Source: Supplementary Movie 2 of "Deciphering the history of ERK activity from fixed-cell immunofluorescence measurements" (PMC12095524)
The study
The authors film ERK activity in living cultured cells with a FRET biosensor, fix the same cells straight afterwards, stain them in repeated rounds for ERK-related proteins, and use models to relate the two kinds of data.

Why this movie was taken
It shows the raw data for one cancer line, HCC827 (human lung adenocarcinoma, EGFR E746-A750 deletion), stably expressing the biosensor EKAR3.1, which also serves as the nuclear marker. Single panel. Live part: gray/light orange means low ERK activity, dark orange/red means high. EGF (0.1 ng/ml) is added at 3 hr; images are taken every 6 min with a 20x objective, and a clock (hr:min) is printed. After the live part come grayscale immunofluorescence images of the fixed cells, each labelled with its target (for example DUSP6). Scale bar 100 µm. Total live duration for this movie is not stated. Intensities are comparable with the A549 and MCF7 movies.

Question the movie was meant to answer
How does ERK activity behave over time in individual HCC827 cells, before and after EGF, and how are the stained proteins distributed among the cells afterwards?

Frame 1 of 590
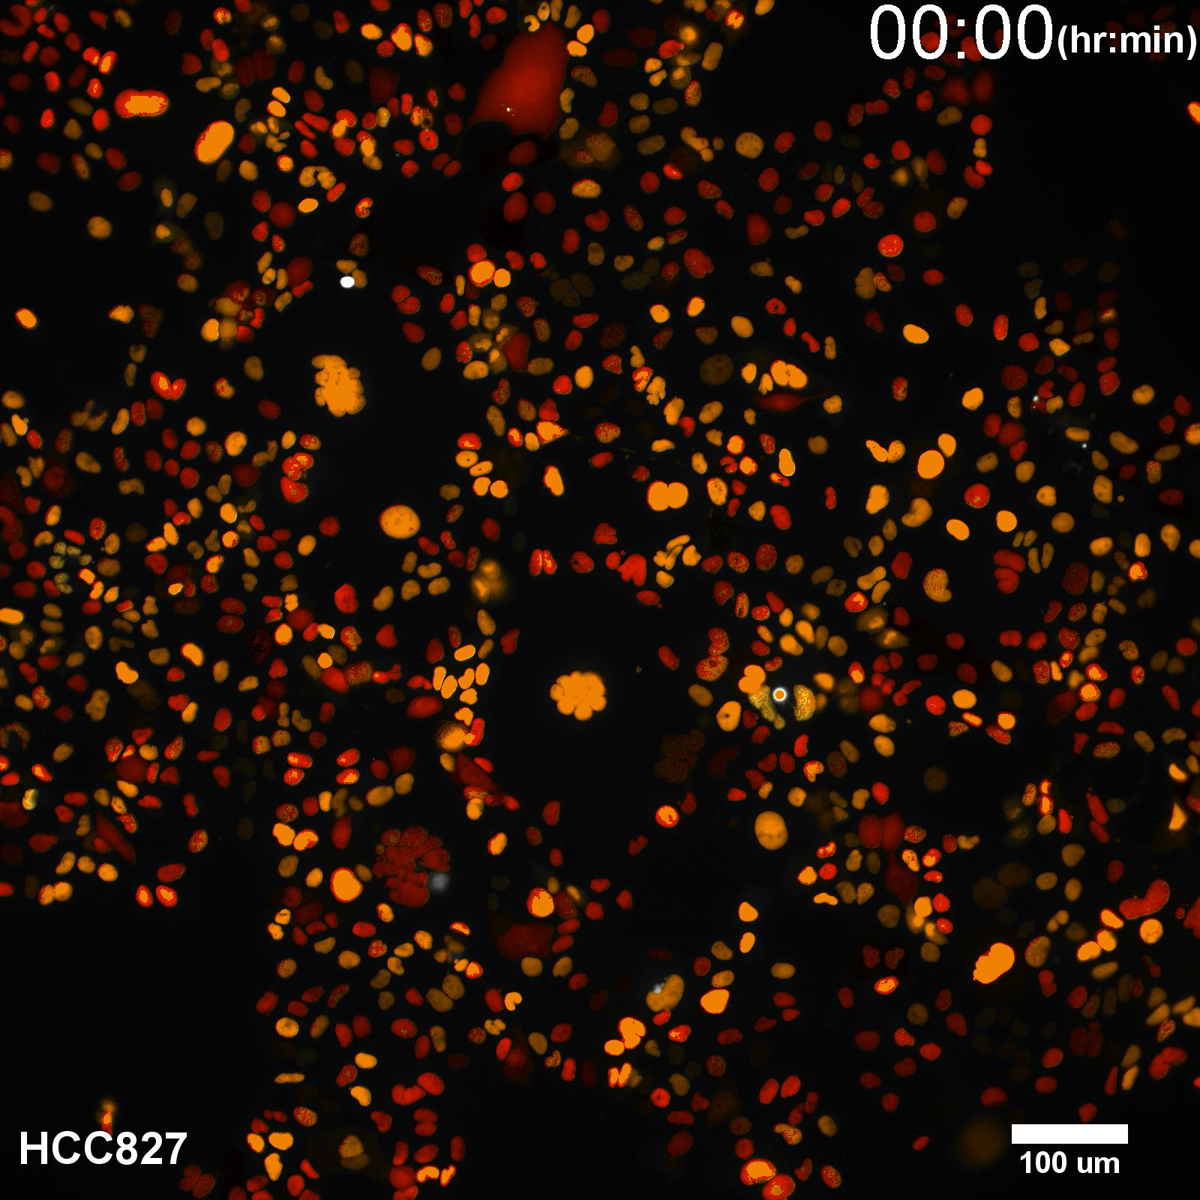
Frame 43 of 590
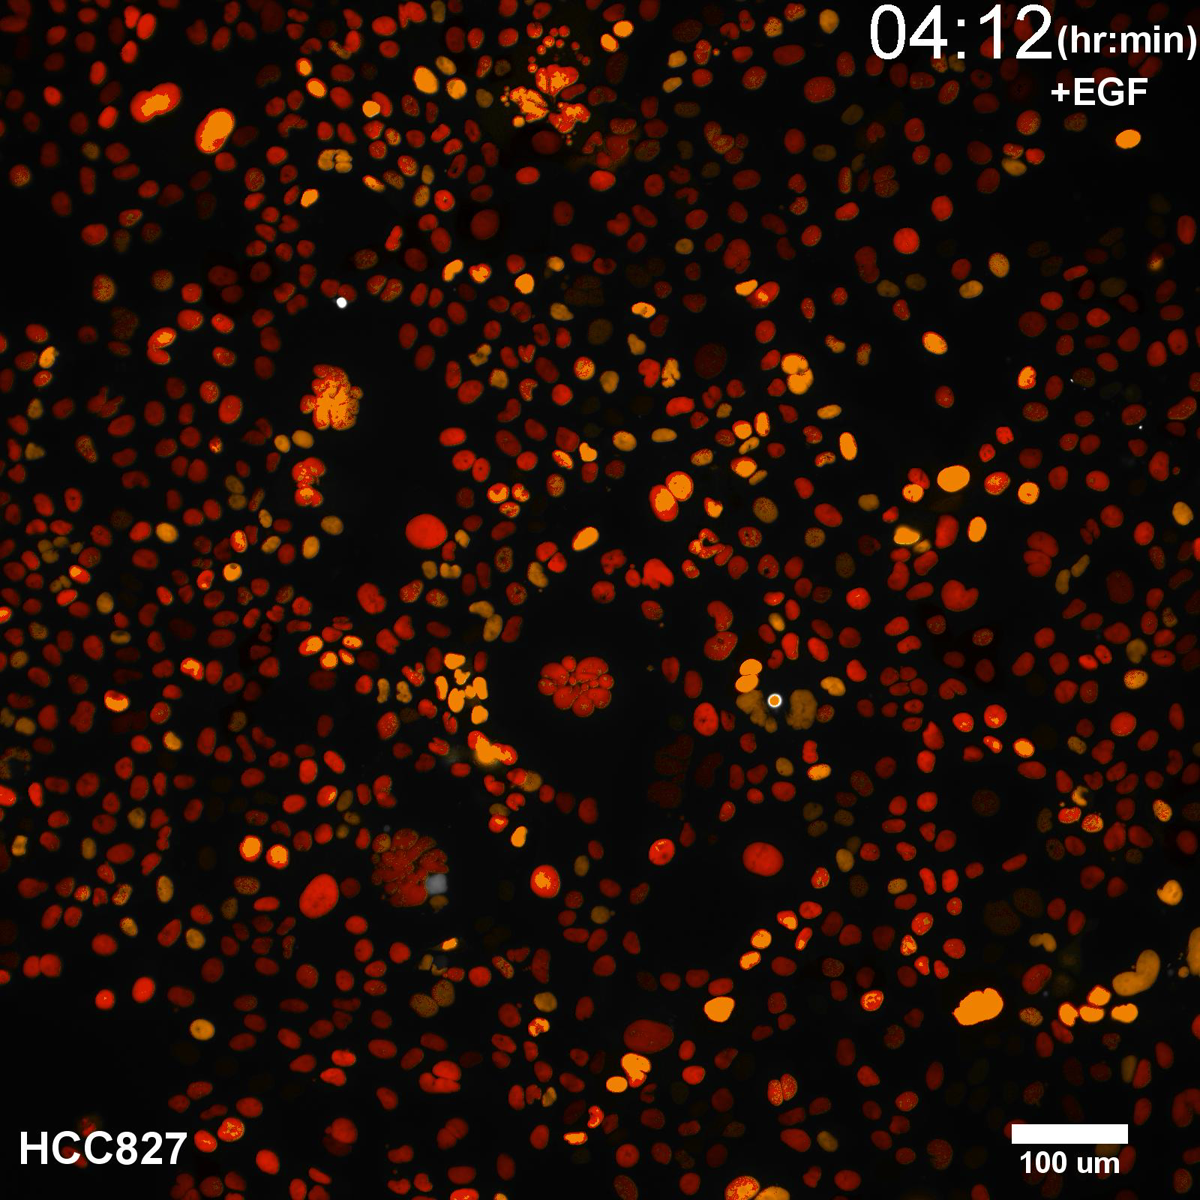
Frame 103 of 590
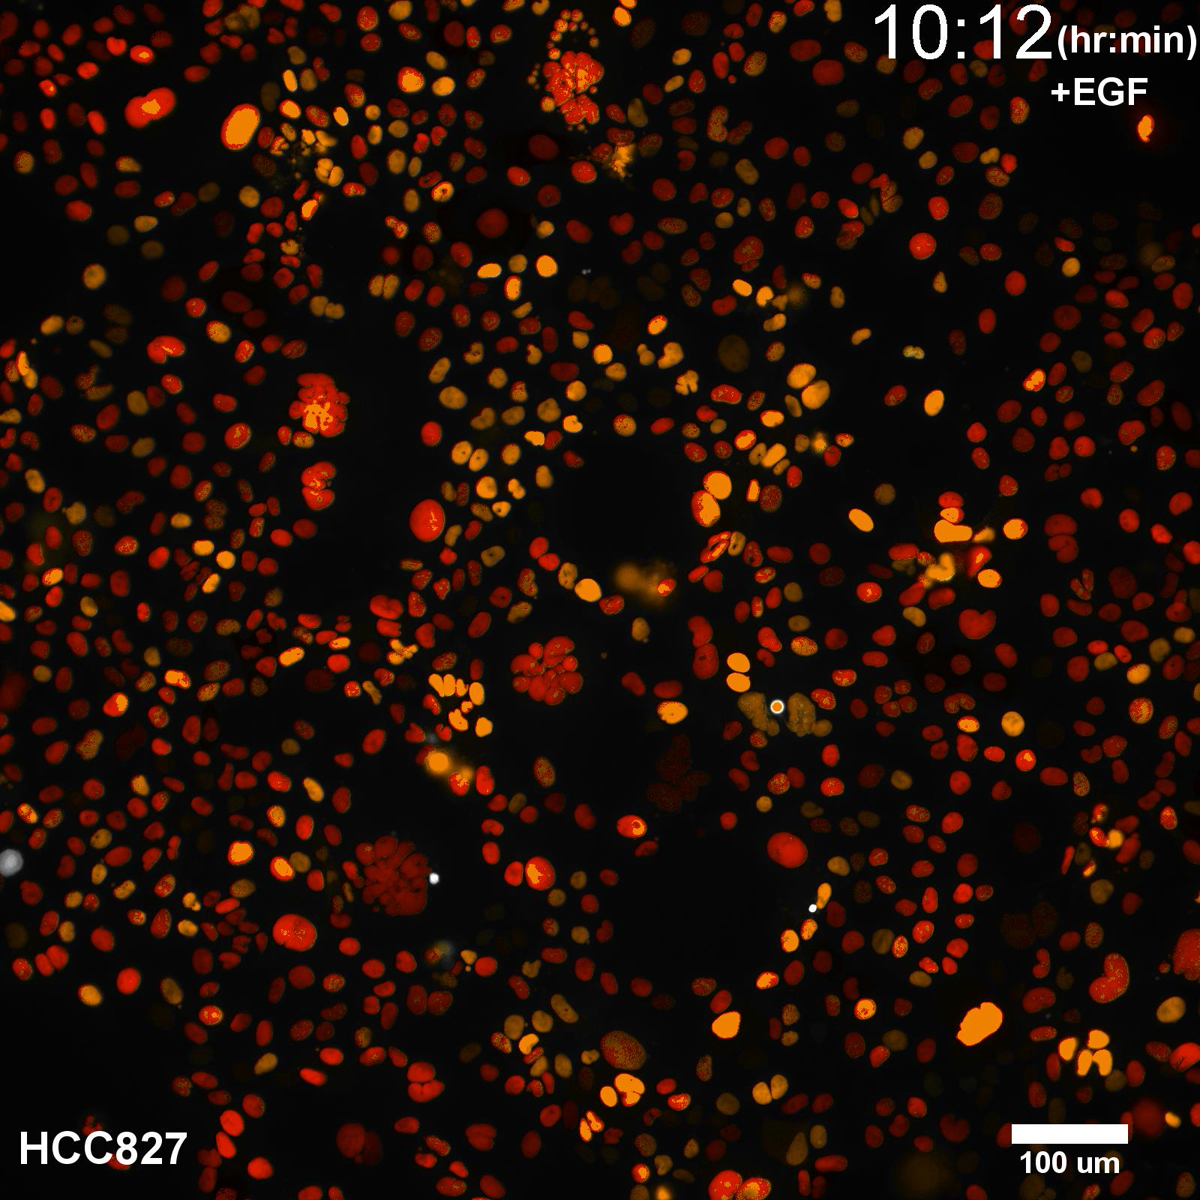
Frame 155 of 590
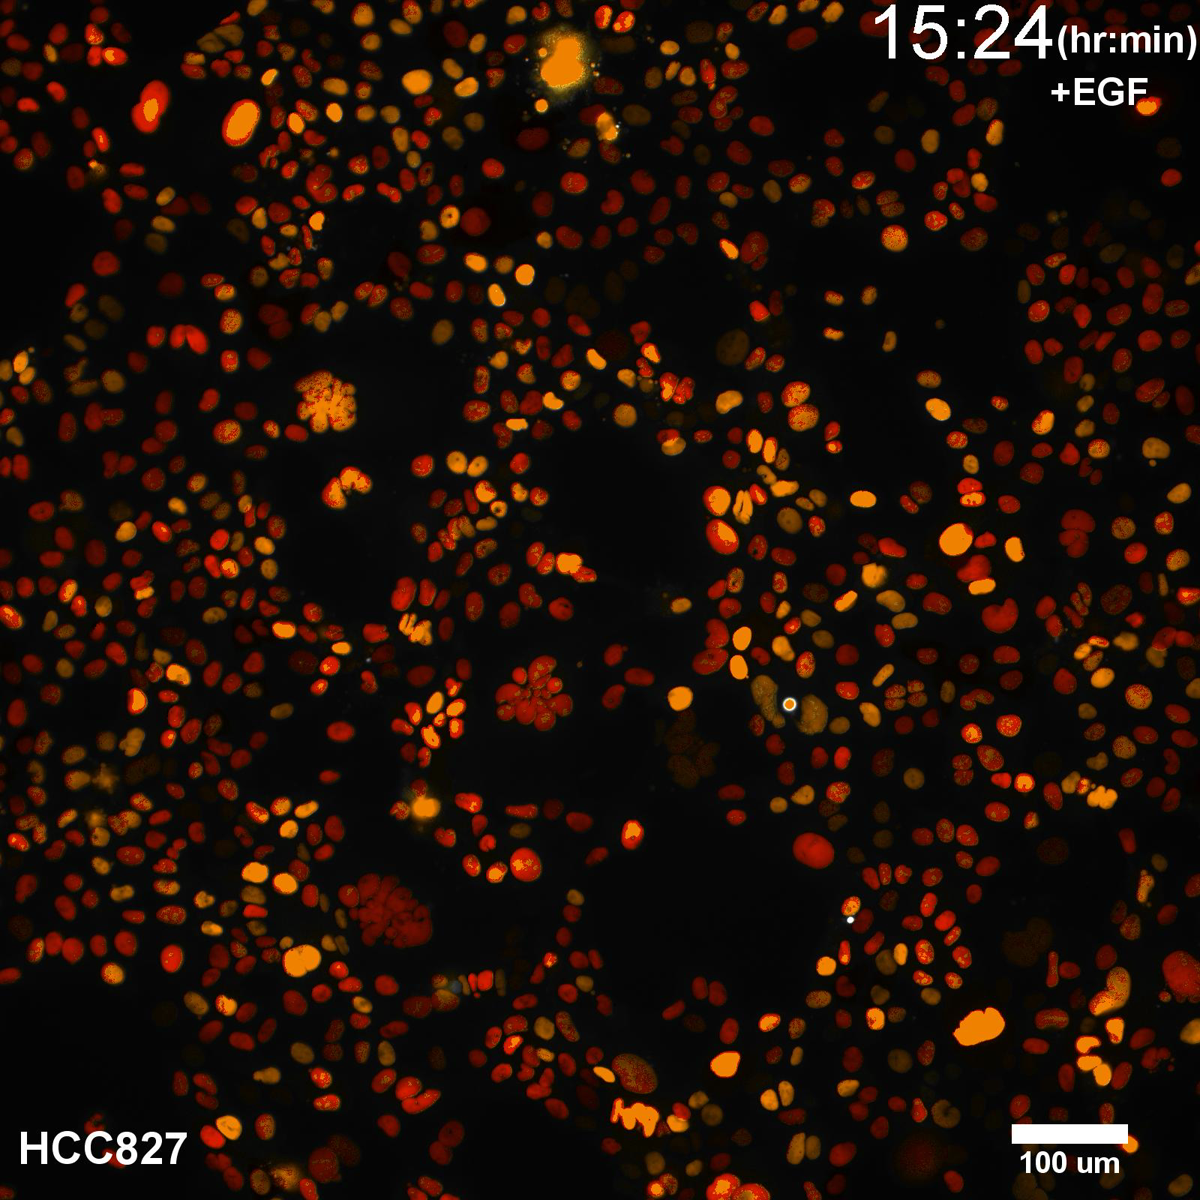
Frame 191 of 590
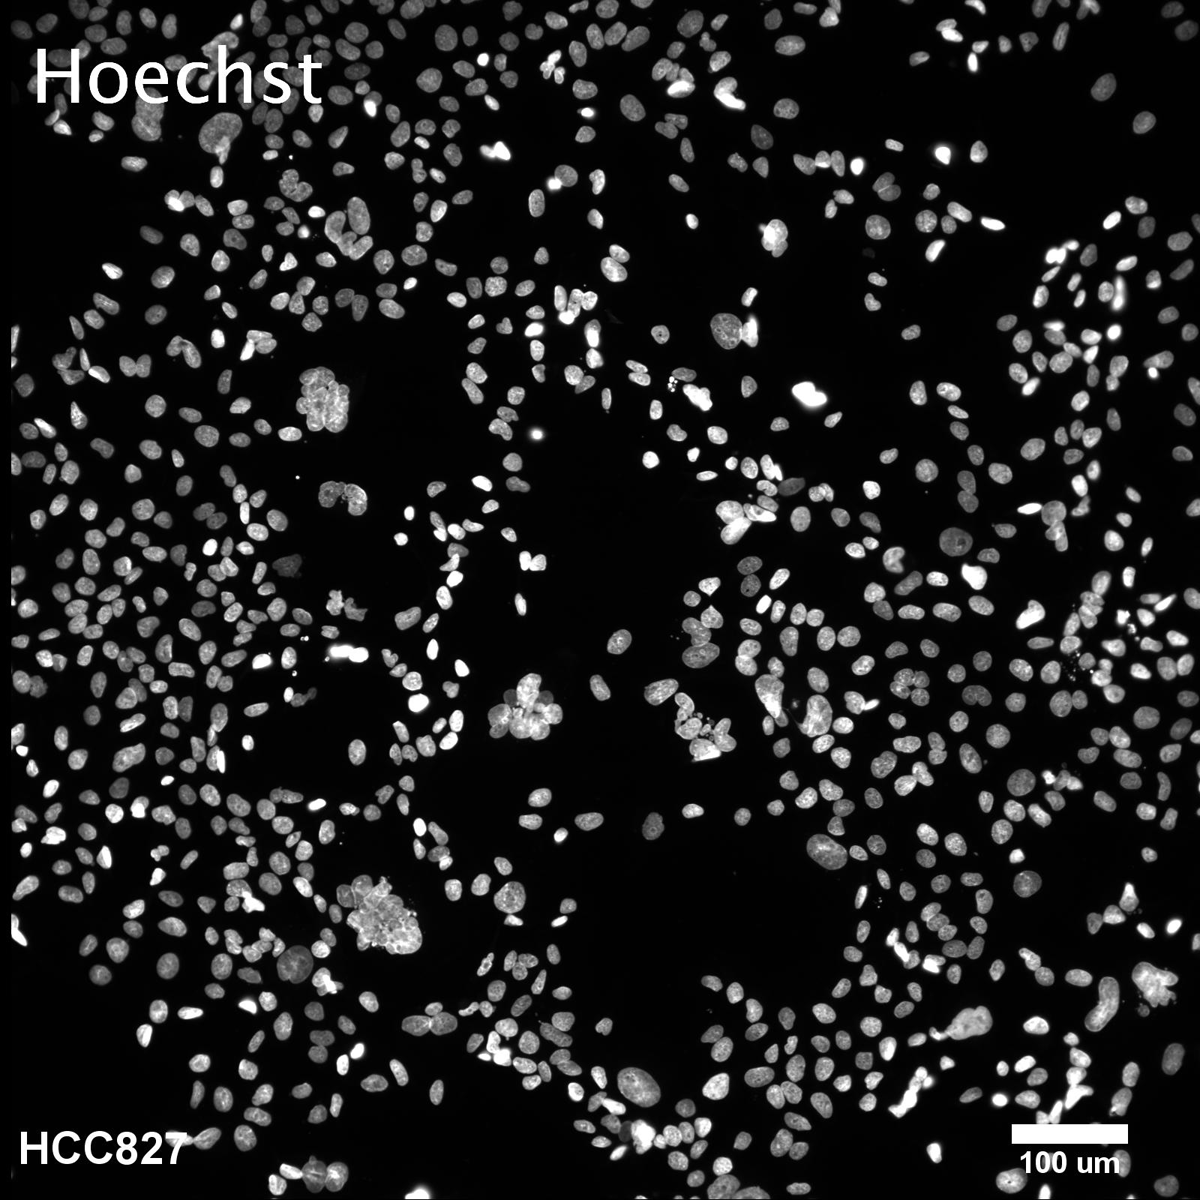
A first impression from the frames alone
Stably low-ERK large nuclei with low c-Jun, low EZH2 and no strong pRb. Seen: the pair reads low through the sampled live frames. Afterwards the large nuclei at its site are among the dimmest for c-Jun and EZH2 and show only haze for pRb, while Fra-1 is ordinary. From other work: EZH2 falls in senescent or cycle-exited cells. Inference: a rare stable state, perhaps senescent-like or drug-tolerant-like, exists among switching cells, with Fra-1 decoupled from c-Jun. The ordinary Fra-1 is the unexplained part.

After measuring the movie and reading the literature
One giant two-nucleus cell kept low-ERK colour
In a dish of lung cancer cells whose growth signal (ERK) flickers, one very large cell with two DNA-rich nuclei around a round body showed the low-ERK colour for all 19 hours and then had unusually little c-Jun and EZH2 but ordinary Fra-1; its direct ERK stain was bright, so low ERK is not proven, and one cell cannot define a new state.

What is missing comes first. No senescence, cell-cycle label or drug test exists for this cell, and the one direct test of ERK, the pERK stain, is bright in it. The finding is 1 cell, with 2 nuclei, in one movie.

HCC827 cells carry a mutant EGFR and their ERK activity is irregular. The first reader noticed a lobed nuclear pair that stayed low and later stained weakly for c-Jun and EZH2. The pair is real, and the match between live and fixed images is secure: both nuclei flank a round body that travels with them for 19 h and reappears after fixation as a hole in cytoplasmic stains with a small DNA spot. They probably belong to one cell: they move together, a fine DNA-containing thread lies between them, and each holds almost four times the median nuclear DNA signal. A failed division around an engulfed cell would fit, since engulfing hosts can become multinucleate, but neither event was seen.

Of 443 long, unclipped tracks, only these two stayed above 0.9 orange, while a neighbour visibly switched. After removing local haze they rank near the 2nd percentile for c-Jun and EZH2 among 706 nuclei. Fra-1 is ordinary and DUSP1 high, which argues against poor antibody access in general.

Several measurements go against the larger claim. Low c-Jun together with low EZH2 occurs in 32 of 734 nuclei and is no commoner in large ones (2 of 64); only the kept Fra-1 sets this pair apart. Weak pRb is shared by about 85% of the field. Raw pERK is at or above the 99th percentile; other cytoplasmic stains are too, so thickness is the likely reason, and a simple correction removes the excess, but at the edge of its range. The ten stably orange tracks have higher, not lower, pERK and Fra-1 than the rest, although several are clipped and four are the nuclei of this pair and its neighbour. Orange fraction is unrelated to c-Jun or EZH2. Total c-Jun per nucleus is above median, so enlargement explains part of the low concentration.

Ordinary Fra-1 needs no special account: in this line ERK history predicts Fra-1 only weakly (rho -0.13). A549 shows 0 of 65 large nuclei with the profile; MCF7 and MCF10A cannot test it.

The source text and figures I examined do not describe such a cell. Senescent-like giant lung cancer cells are known after docetaxel. What remains is one giant cell with an unusual profile, not a demonstrated senescent, drug-tolerant or even low-ERK state. More wells, raw sensor channels, p21, lamin B1 and EdU would decide.

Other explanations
1. Sensor misreading (about 30%): autofluorescence, a damaged or insensitive sensor, or light from the inclusion holds the colour low despite bright pERK; extra grey/blue signal is present early. Clipping explains other orange nuclei (5 of 9 clipped tracks stay orange) but not this dimmer pair.
2. Volume effect (about 25%, can coexist): total nuclear c-Jun is 1.5 and 1.2 times the median because the nuclei are about 3.4 times larger. Against: Fra-1 and Hoechst are not diluted, and across cells c-Jun rises with area (rho 0.28).
3. Antibody access or focus (about 8%): Fra-1 is ordinary and DUSP1 at the 96th percentile in the same nuclei, and small neighbours stain normally for c-Jun. Antibody-specific masking remains possible.
4. Misregistration or wrong cell (under 2%): excluded by the dot.
5. Low c-Jun or EZH2 caused by low ERK: not supported. Orange fraction against c-Jun rho -0.08, EZH2 0.06, Fra-1 -0.13; the paper gives c-Jun near-zero predictive value in HCC827.
6. A general low-ERK class with this profile: not supported. The 10 stably orange tracks do not differ in c-Jun (p 0.19) or EZH2 (p 0.85).

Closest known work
PMC12095524 (passages and Figs 2, 5, 6 opened): same movie and stains; population correlations only, no such cell described.
PMC10406903 (passages opened), nearest for the cell type: docetaxel makes polyploid giant A549 and H1299 lung cancer cells with senescence features. Same giant-cell theme; drug-induced, and the passages show no EZH2, c-Jun or live ERK.
PMC7563411 (passages opened), nearest for the shape: entosis review with crescent host nuclei, internal vacuole, inadequate cytokinesis and multinucleate hosts; no ERK or stain profile in the passages.
Left as new: only the combination, in one untreated-by-drug HCC827 cell, of a 19 h low-colour ERK record with low c-Jun and EZH2 and ordinary Fra-1.
Not opened: PMC10380821 and PMC13256055 (reviews of senescence-linked giant cancer cells), PMC11239069 (docetaxel giant ovarian cells), PMC4082869 (giant cells and EZH2 in ovarian tumours).

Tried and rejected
General stably-low-ERK class with low c-Jun and EZH2: rejected here (10 of 452 tracks, no difference in either stain). Joint low c-Jun and EZH2 as a mark of large nuclei: rejected, 2 of 64 against 2.8 expected. Same class in A549: 0 of 65. Misregistration: rejected by the travelling dot. Clipping: explains several bright orange nuclei, not this pair. Adjacent binucleate cell (ids 483, 501): low c-Jun (5-10 percentile) and high Fra-1, but ordinary EZH2 and a clipped sensor, so only a partial match. c-Jun given Fra-1: the pair is at the 2.3-2.5 percentile, not the extreme; many of those below it are edge or near-zero objects. First measurement scripts failed or returned nothing and were rerun.

